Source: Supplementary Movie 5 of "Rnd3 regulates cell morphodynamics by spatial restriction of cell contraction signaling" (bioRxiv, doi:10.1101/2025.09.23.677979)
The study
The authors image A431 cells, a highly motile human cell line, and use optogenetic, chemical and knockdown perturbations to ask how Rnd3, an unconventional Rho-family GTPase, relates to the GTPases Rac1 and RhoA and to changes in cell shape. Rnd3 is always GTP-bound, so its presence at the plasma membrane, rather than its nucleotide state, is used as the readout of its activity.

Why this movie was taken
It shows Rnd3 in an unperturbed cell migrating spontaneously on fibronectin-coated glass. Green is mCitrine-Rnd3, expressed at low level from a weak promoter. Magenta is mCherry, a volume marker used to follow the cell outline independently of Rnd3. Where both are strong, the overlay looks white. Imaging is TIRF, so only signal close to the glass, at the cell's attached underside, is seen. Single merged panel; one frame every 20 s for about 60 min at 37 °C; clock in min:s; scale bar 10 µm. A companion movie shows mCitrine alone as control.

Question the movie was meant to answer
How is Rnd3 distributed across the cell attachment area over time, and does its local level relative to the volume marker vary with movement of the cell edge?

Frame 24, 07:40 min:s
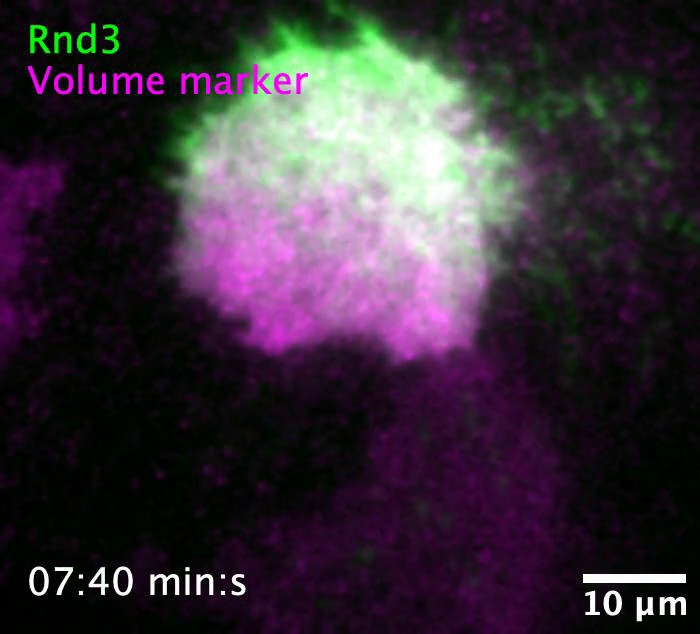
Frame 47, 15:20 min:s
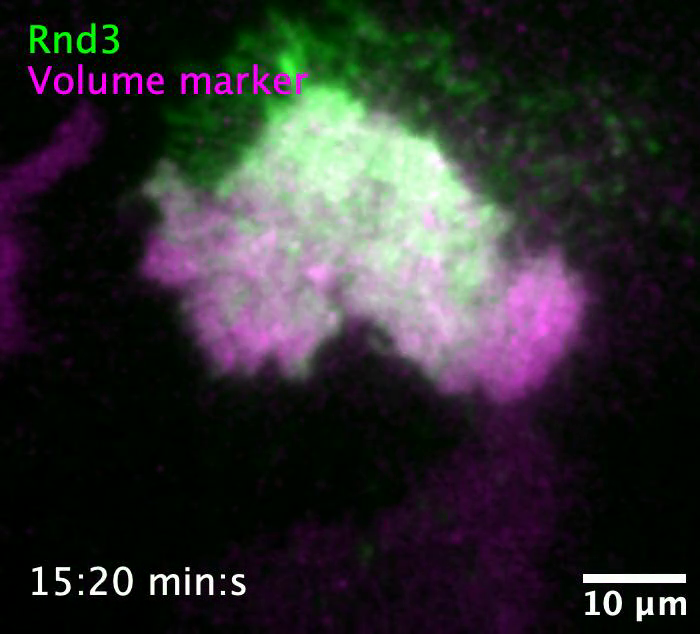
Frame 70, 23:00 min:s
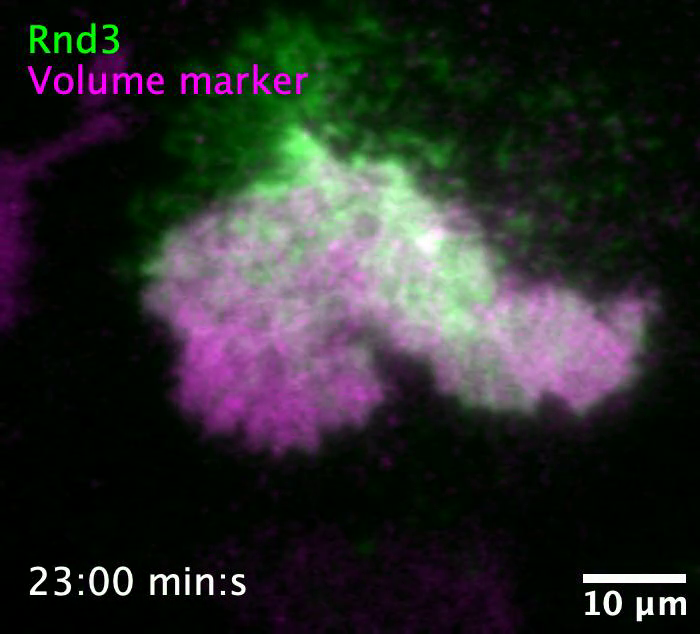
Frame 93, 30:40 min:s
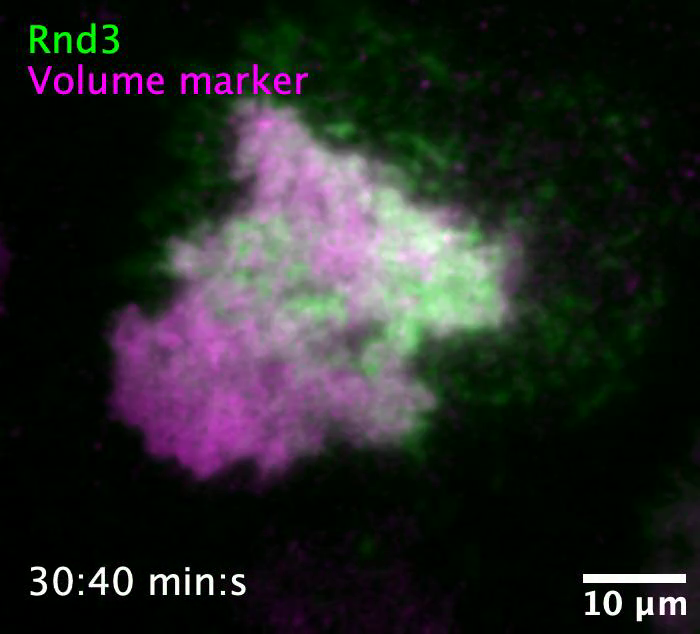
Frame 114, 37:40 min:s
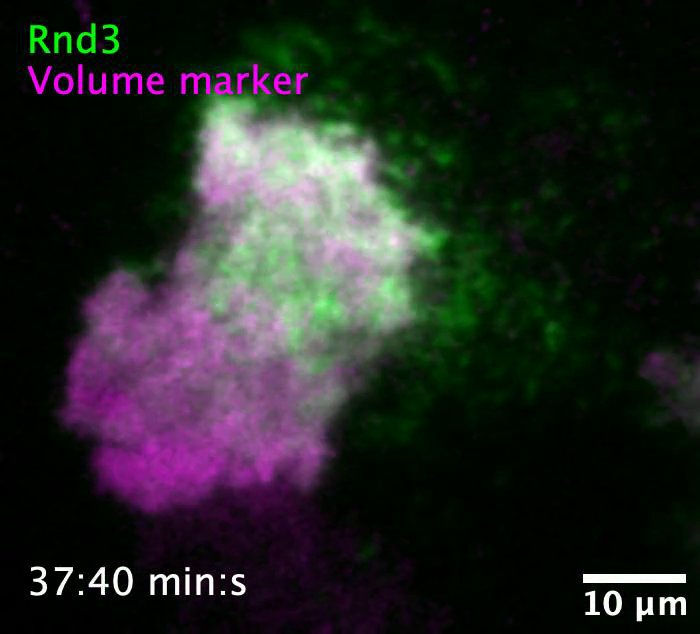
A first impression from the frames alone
The Rnd3 boundary at the lobe neck seems fixed to the glass while the lobe tip goes out and comes back. In the close-ups, which use one fixed window, the body-side border of the lobe's Rnd3-poor zone stays within about 1-2 µm of one place on the glass by eye from about 11:40 to 28:40. Over that time the lobe extends by many µm, stalls and begins to withdraw. The contrast across the border weakens after about 19:00 but its place hardly changes. A depletion zone set only by distance from the moving edge should shift with that edge. A fixed border suggests that Rnd3 in the older attached membrane is held in place, or that adhesions or cortex at the former cell edge act as a fence, so newly added footprint starts Rnd3-poor. The concave neck is a simpler competitor, because a corner pinned by adhesion could fix the border by shape alone.

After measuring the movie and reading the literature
Rnd3 step stays put as cell lobe moves
Where one side lobe grows out of one crawling cell, a stretch of about 3 micrometres of the border between membrane rich and poor in the protein Rnd3 stays within about half a micrometre of one place on the glass for 16 minutes while the lobe tip moves out and back by many micrometres, although along most of the rest of the lobe's width the border moves with the tip.

Two tests this claim needs cannot be run here: whether Rnd3 crosses the line, and whether adhesions or cortex lie on it. A third, repetition beyond attachment age, came out against it: 0 of 2.

Rnd3 is sparse under newly made parts of a crawling A431 cell, which the authors ascribe to Rac1 at the protruding edge. The finding asks whether the inner limit of that sparse zone follows the edge or stays on the glass. In this lobe it does both. Along the centre it stays near 10 µm while the tip goes out 9.9 µm and back 7.3 µm (slopes 0.03 and 0.02). On the lower side the same fit gives 0.87, so the method can see motion. Drift is at most 0.3 µm. Parallel strips narrow the fixed stretch to about 3 µm. An axis chosen automatically through the same lobe misses it and gives 0.37. The observation is therefore real but narrower than 'the border'.

Most of the pattern is explained by time. Rnd3 relative to the volume marker rises for 20 min or more after a patch of glass is first covered. This age accounts for 90 % of the variance on the lower axis and 71 % on the centre, against about 30 % for edge distance. Fig. 2d already shows slow recovery. So a depletion zone of fixed width is a poor description here, and slow filling a better one.

Is there more than age? I took the age curve from the lower strips and predicted the three central ones. It predicts a border moving at 0.74-0.98 µm per µm of tip travel; the observed value is 0.03. The step left over grows from 0.28 to 0.71 in the centre strip. An age curve fitted to each strip itself does better at one strip and during withdrawal, so the excess is not proven.

Across both Rnd3 movies 2 of 19 measurable protrusions have a strictly fixed border, both in Movie 3, and age alone reproduces both. One weak fixed border also occurs in the mCitrine control. A pause of the edge does not predict fixity. The concave neck remains a serious competitor, since corner tracking failed. Glass residue later shows a step at the same place, but the retracting edge stalled there.

What is seen: one short, persistent, glass-fixed Rnd3 step in one lobe of one cell. What is untested: immobile Rnd3, a fence, or pinning by shape. The paper plots this cell along another line, and I found no such border described. Nearest papers opened concern edge-based activity, adhesion-set actin boundaries and substrate footprints.

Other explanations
A. Edge-locked depletion only (5 %): against it on the fixed stretch (slope 0.03); fits the lower side and the tip core.
B. Time since attachment only (30 %): accounts for most of the lobe and for both fixed cases in Movie 3; fails on 3 central strips of this lobe. Across 19 events observed slopes are higher than the age simulation (median 0.55 against 0.27; p = 0.07), so age alone predicts more fixed borders (8 strict) than are seen (2).
C. Pause of the edge writes the border (10 %): centre edge slow at 7-10 µm in frames 15-28, then faster; but dwell does not predict fixity (Spearman 0.10, p = 0.70, n = 19), and strips at +7 to +9 µm dwelt at about 10-12 µm without a fixed border.
D. Concave corner pinned by shape or adhesion (25 %): the fixed stretch adjoins the neck; corner tracking scattered over 8-18 µm and cannot exclude it.
E. Retraction-enriched Rnd3 in the body flank (part of the step, not separated from the others): the upper body flank retracts and the paper reports Rnd3 enrichment in retraction.
F. Glass-bound residue: texture correlates with later residue (0.24-0.58) and residue has a step at 8-10 µm after the lobe left (60, 37-44, 24); but it is dimmer than the cell, appears on axes with no sharp in-cell border, and the retracting edge stalled there.
G. Drift, saturation, repeats: excluded as cause; height minor. Percentages overlap.

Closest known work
Nearest: the source preprint (opened). Same cell, same depletion and a slow recovery in Fig. 2d; left as new is that part of the inner border stays on the glass while the tip moves, and that attachment age predicts the ratio better than edge distance in this lobe.
PMC10724141 (opened, passages): Rac/Rho in A431 protrusion-retraction cycles, edge-based; no Rnd3 border in the passages.
PMC2535565 (opened, passages): new focal adhesions define the lamellipodium/lamellum boundary; a possible mechanical line, but about actin flow.
PMC8257581 (opened, passages): MDCK footprints guide later motion; memory in the substrate.
PMC3690454 (opened, passages): phosphorylated Rnd3 moved to cytosol by 14-3-3; no spatial border.
PMC5500227 (not opened): actin fences in the membrane, a lead only.

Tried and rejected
Against the reading: automatic axis on the same lobe not fixed (slope 0.37, SD 2.2); only 2 of 19 strictly fixed; both explained by age; one control border also fixed though weak. Earlier pooled comparison with an edge-locked simulation p = 0.06, n = 18, suggestive only; a looser count (slope below 0.4) gives 9 of 19 and overstates fixity because several have SD above 1 µm. The last test's repeat of the edge comparison was cut off in the printout and is not quoted. Best single predictor is mixed: main movie age 7, glass 4, edge 1; Movie 3 glass 6, age 5, edge 0; in the control glass won 9 of 10 on small variation, so 'glass wins' alone is weak. Rejected methods: fixed ratio threshold and green-only step on the centre axis, which jumped; unmasked upper strip (redone); residue as proof of anchoring; corner tracking.

